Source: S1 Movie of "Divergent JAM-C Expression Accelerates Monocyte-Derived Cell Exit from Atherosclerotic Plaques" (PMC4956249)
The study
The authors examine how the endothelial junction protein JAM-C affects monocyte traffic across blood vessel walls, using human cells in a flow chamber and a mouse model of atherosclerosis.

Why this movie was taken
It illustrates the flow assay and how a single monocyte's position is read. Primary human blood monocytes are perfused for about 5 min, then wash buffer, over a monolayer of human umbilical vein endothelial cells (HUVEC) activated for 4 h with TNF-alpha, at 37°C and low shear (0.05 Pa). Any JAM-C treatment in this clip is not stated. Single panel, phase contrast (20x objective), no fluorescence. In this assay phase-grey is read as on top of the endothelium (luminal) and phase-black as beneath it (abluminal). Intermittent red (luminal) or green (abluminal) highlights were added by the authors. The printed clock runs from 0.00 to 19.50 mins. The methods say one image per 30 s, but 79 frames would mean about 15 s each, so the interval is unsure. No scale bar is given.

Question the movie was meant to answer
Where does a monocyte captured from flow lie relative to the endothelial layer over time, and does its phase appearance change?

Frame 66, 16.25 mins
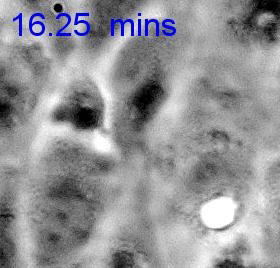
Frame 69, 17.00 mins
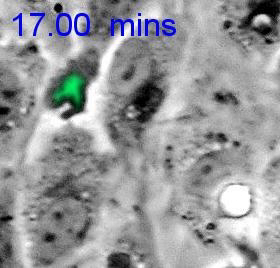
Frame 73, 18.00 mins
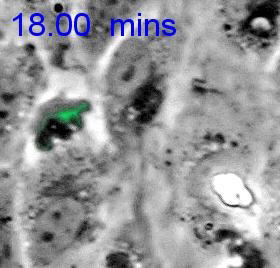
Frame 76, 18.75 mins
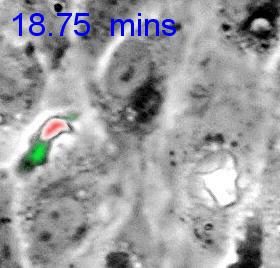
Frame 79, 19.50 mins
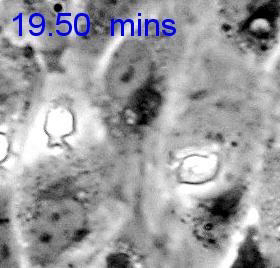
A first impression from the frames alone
Return starts from the middle of the cell, between dark lobes, not from a leading tip. Seen: a pale speck in the dark core at 18.00 min is followed at 18.25 min by a small luminal-marked patch between three abluminal-marked lobes. The patch becomes a bright bulge by 18.75 min while two lobes vanish and the third is the last to empty. On entry, by contrast, a process appeared beside the bright body and fanned out beneath. Inference: the exit may open over the cell body, with the lobes draining into it like spokes, perhaps where the body lies under a junction. This may be a different mechanical mode from front-led entry: an upward bleb or dorsal protrusion rather than a leading lamella.

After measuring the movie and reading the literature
Returning monocyte exits mid-body, not tip first
In the one return that could be followed (1 of 1), a white blood cell coming back from beneath a vessel-lining layer seems to surface first at a fixed spot within its outline, after its front has already passed that spot, and its dark lobes then disappear as the bright part there grows.

A monocyte that has crept beneath an endothelial layer sometimes comes back up. Which part of the cell goes first? This material resolves one return (1 of 1), with no junction, nucleus or actin label and no depth information. Cause and mechanism are therefore untested, and nothing here extends to other cells. The only other movie samples once a minute under drawn tracks and cannot test it.

What is seen: before the return, the dark cell reverses and moves down the image. The future exit point, near (54,125), is bare at frame 70, covered at 71, fully black at 72, and shows a small pale spot at 73 (grey 210, 42, 11, 67). By then a lobe extends about 25 px past it. The spot is 4.8 px from the centroid and 13 px inside the outline. The strongest spots and red-patch centroids over frames 73-77 lie within about 4 px of one another while the body moves much further, with a steady stage. The right-hand lobes vanish by frame 76 and the advanced lower-left lobe by 77. The cell is bright and rounded at frame 78.

What weakens it: the first spot is tiny, and averaged over 7x8 px the site barely changes from frame 72 to 73 (20 to 23). Later frames carry the authors' colour. In frames 74-75 the patch is already near a rim, 5.8 px deep. Frame 73 has a second, brighter pale spot that is merely a gap between lobes, and earlier specks reach contrast 53 without exit, against 65 here. The case rests on fixed position and growth.

The reading I favour, at about 65%, is that this cell found a permissive point under its already spread body and withdrew its lobes through one opening there. A border-like band beside the site is compatible with a junction, by inference only. The chief rival is a side exit seen in projection.

A separate exit machine is not supported: the same cell's entry also used a fixed point with lobes on both sides. The difference is only that the entry spot sits at the rim of the fan and the exit spot starts inside. Bleb and lamella cannot be told apart.

The source paper highlights the event but the passages read do not describe its shape, and Fig 4A draws entry and exit as mirror images. Fixed-portal crossing is known in dendritic cells. What I did not find described is this order of events in a return, but the search was limited and one likely paper was unavailable. It is a single-cell anecdote worth a labelled 3D test.

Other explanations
1. Exit from a side or local front of a turning cell, with the bud overlapping the body in projection (about 22%). For: near-rim position in frames 74-75 (depth 5.8 px), and the cell had reversed direction around frames 70-71. Against: at frame 73 the speck is 13 px deep and the site had been covered for two frames.
2. Speck is a vacuole or gap unrelated to the later bulge (about 9%). For: contrast up to 53 in other frames, pale ring at frame 65 without exit, another frame-73 spot is such a gap, and the speck is only a few pixels. Against: it coincides within about 4 px with the bulge in every following frame while the body moves. If true, the bulge still starts at this site in frame 74, but nearer a rim.
3. Phase or focus artefact (about 4%). Against: stable focus in frames 70-79 and a bright rounded cell in frames 78-79.
4. The authors' highlight creates the pattern: rejected for frame 73, which is neutral grey there; in frames 74-77 the tint limits intensity reading.

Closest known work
Nearest opened: PMC4956249 (the source): same cell, same phase reading, return scored but its geometry not described in the passages read. What is left as new is one described sequence: front passes the site, first luminal spot inside the outline, lobes lost around it.
PMC11294460 (opened, passages): dendritic cells arrest 3-15 min, re-polarise towards a lymphatic monolayer and cross, 84% at multicellular junctions. Same: arrest over a fixed portal and vertical re-polarisation. Differs: cell type, and cells loaded on top of the monolayer. This makes fixed-portal crossing itself known.
PMC6051341 (opened, passages): forward monocyte crossing by subendothelial pseudopods, several when L-selectin shedding is blocked; opposite direction.
PMC12523990 and PMC13403075 (opened, passages): monocyte rTEM on TNF-activated endothelium under flow, rates and dwell time; no shape sequence found.
PMC4504024 (opened, passages): neutrophil rTEM through junctions in vivo; the passages seen do not say which part leads.
PMC8437435 (not opened, search summary): neutrophils cross under junctional endothelial protrusions, forward direction.
PMC3145149, believed from memory to be the 2011 in vivo neutrophil study: unavailable, so prior description there is not excluded.

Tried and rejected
Overlay artefact: rejected for frame 73. Drift or refocus: rejected for frames 70-79. Control specks: frames 38-72 reach 53, so a speck alone is not diagnostic; frames 50-68 are softer, which could hide specks and make that base rate too low. Frame-72 spot: not claimed. Separate exit mechanism: not supported by the entry comparison. Lower-right dark cell apparently replaced by a bright one at frames 49-50: cut by the frame edge with a jump of about 20 px, not counted as a return. S2: tracked returns (cells 11 and 16) but no resolved intermediates. Segmentation at frames 76-77 captured only the bright bulge, frame 31's mask only the bright body, and frames 36-37 had no red above threshold; these are not used. Entry masks may include neighbouring dark texture.

